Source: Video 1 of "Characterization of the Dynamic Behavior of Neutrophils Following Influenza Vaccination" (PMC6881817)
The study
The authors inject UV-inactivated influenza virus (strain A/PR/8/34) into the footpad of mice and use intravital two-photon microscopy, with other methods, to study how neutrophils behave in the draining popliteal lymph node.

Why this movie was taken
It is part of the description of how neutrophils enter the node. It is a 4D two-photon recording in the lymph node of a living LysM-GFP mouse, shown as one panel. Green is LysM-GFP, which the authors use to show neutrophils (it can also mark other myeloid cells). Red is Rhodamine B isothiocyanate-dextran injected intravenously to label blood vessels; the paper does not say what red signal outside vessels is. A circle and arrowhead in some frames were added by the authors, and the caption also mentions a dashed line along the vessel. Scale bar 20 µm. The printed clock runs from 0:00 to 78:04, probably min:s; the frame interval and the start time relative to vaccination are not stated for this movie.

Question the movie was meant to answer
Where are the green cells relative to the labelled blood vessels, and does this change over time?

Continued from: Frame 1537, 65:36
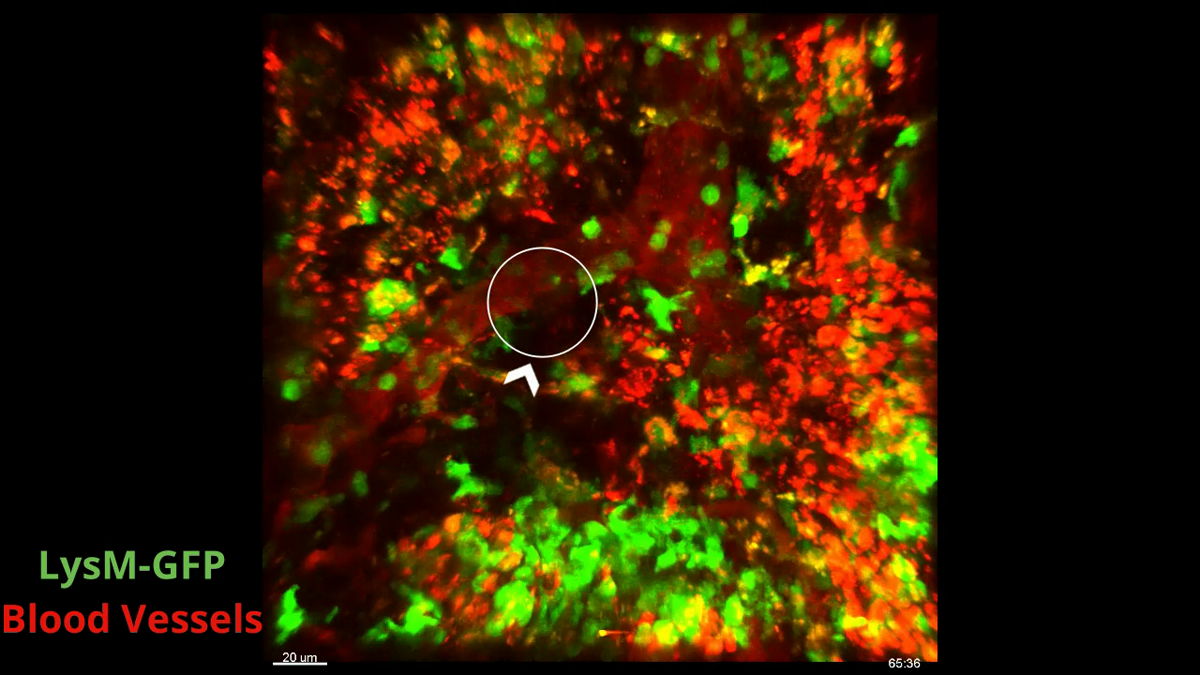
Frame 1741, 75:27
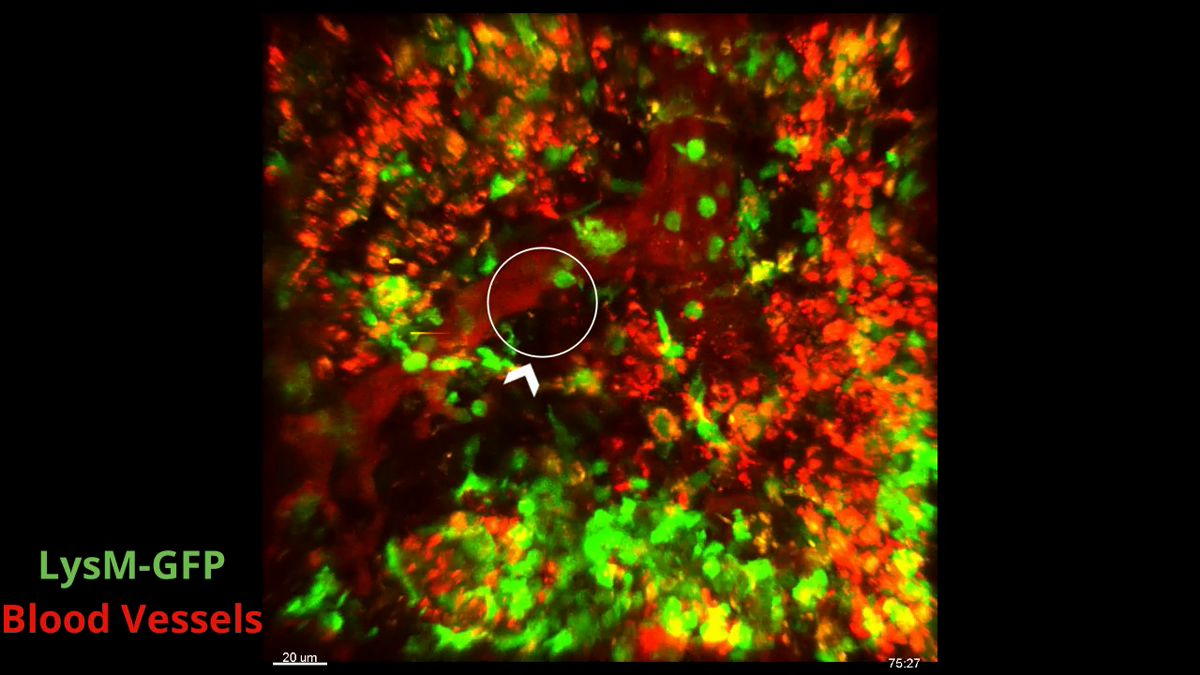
A new group of LysM-GFP cells, probably neutrophils, gathers where the branch meets the tissue beside the arrowhead, and it is fed from both sides of the wall. From about 70:15 a tissue cell moves 8–10 µm from beside the arrowhead to the vessel's edge within a minute, while a large GFP cell over the lumen extends a point toward the same spot. By 71:59 they and neighbours form a chain about 35 µm long, running from over the lumen into dextran-free tissue. The chain then breaks up, leaving elongated and rounded cells mostly along the edge at 75:27. Exit through one permissive stretch may contribute, with signals such as LTB4 drawing cells together, but convergence from the tissue is at least as well supported and no crossing is resolved.

Nearer the junction, a round cell sits almost still at the luminal edge for about three minutes, with a thin process reaching past the edge for part of that time. In the circle, a thin, curled GFP process just outside the wall keeps its place from about 67 min.

The cell at the junction corner becomes a spindle by 67:03 and stays nearby, supporting local probing. A large granular GFP cell or cluster holds the branch mouth from about 72 min. The deep patch grows slightly until about 70 min, then levels off.

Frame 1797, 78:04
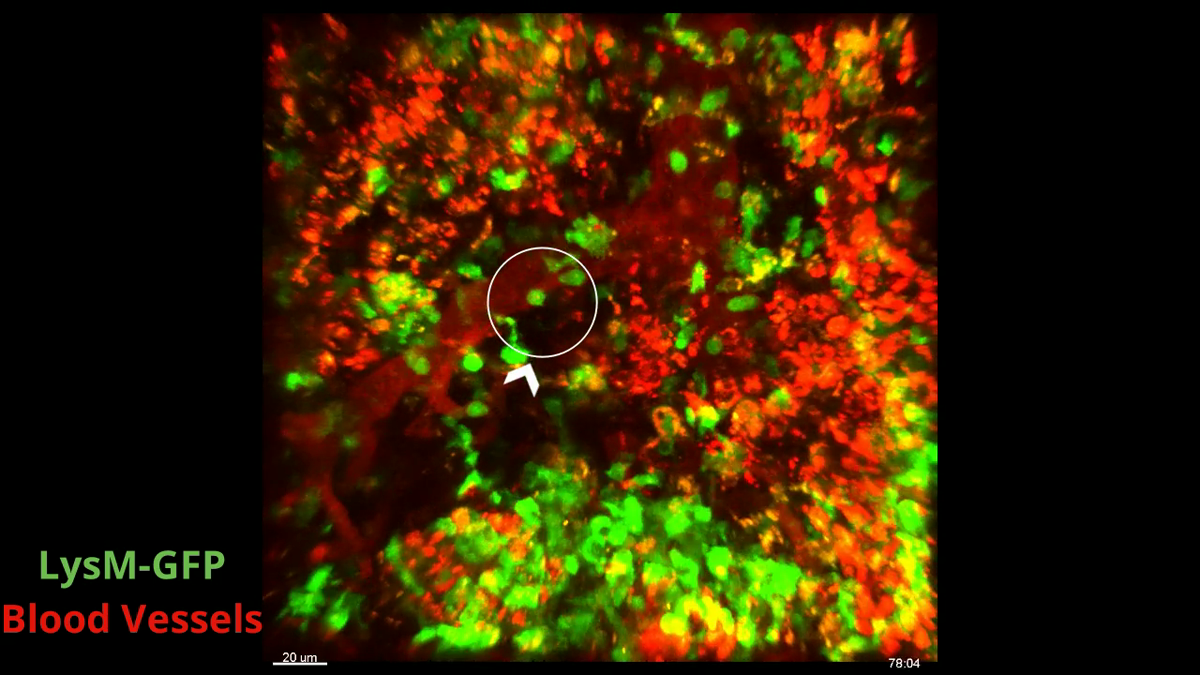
The nearest LysM-GFP cell beside the arrowhead ends the movie outside the vessel, not caught in mid-exit. Already outside the lumen as an elongated cell at 75:27, it stays beside the arrowhead and rounds up by 78:04, about 10–15 µm from the lumen's edge. It then touches a thin, beaded process that leads up to the edge and looks like a trailing uropod. That process, however, has held the same place since about 67 min, long before this cell reached it. It more likely belongs to a resident perivascular myeloid cell, or is a remnant left at the wall, so the pair does not add evidence for a crossing.

Round cells keep passing through the branch, so supply continues. A broken string of GFP cells now links the vessel's edge to the deep patch, a plausible route inward, but no cell is tracked along it. The patch looks somewhat denser, but the view shifts slightly just after 75:27, so this cannot be read as growth.

Overall, vessel-associated cells turn over throughout, with probable exit at this wall, clearest at 40–41 min, and some apparent return toward the vessel.

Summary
In inflamed tissue, neutrophils generally slow on activated venular endothelium, arrest through integrins, crawl and cross into tissue. This movie shows parts of that sequence in a vaccine-draining lymph node. From 0:00 to 25:54, round LysM-GFP cells turn over in a dextran-filled vessel and its side branch; some arrest for minutes or crawl at about 5–10 µm/min, and cells repeatedly line the branch's lower edge. At 26:11 the view jumps by about 70 µm, but it shows the same junction, and the authors' circle lies on or beside that edge. There, between 40:06 and 41:16, a cell extends a tip past the lumen, forms a neck and comes free outside, a probable exit. Between 46:30 and 49:50 a cell apparently moves the other way, from outside to the luminal side. Cells occupy the tissue side again around 57–64 min, and at 70–72 min tissue and vessel-associated cells converge on the wall. Deeper in the tissue, a GFP-rich patch grows steeply from 40 to 44 min and further to about 70 min, probably a neutrophil swarm.

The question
The movie answers it partly. LysM-GFP cells occupy the labelled lumen, its edges and the surrounding tissue from the start (0:00), and their positions clearly change. Vessel-associated cells turn over throughout. At the circled branch, a cell lies on the luminal edge at 36:03, one probably exits at about 41 min, one lies just outside at 45:54, only dim remnants remain at 65:36, and GFP cells again occupy the wall and adjacent tissue at 78:04. Exit is probable but movement is not one-way, and net flow cannot be counted. The endothelium is unlabelled, cells could overlap in depth or come from tissue, and the jump at 26:11 breaks tracking of luminal cells although the site is the same. Not every GFP cell need be a neutrophil.

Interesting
First, one stretch of branch wall appears to capture cells, let them out and perhaps take one back. It may be a permissive site set by adhesion molecules, chemokines or loosened junctions. Confidence is moderate for recurrence and exit, low for reversal and mechanism. Labelling endothelial junctions and Ly6G, 3D tracking, and blocking ICAM-1 or integrins would test it.

Second, GFP coverage of the deep patch rises from about 15% at 40 min to a third at 44 min and more than half by 70 min. The first rise occurs while surrounding dextran-laden cells stay steady, so focus drift does not easily explain it; small view shifts near 55 and 76 min may add to later steps. Swarming is likely (moderate confidence); an LTB4 relay is a guess. Drift-corrected volumes, then LTB4-receptor blockade, would test this.

Third, large, fairly stationary cells carry both GFP and dextran signal. They are probably macrophages that captured tracer, perhaps positioned to sample material near vessels. Confidence is moderate, since autofluorescence or overlap could mimic uptake. Imaging without dextran, staining for CD169 and F4/80, and high-resolution sections would test this.

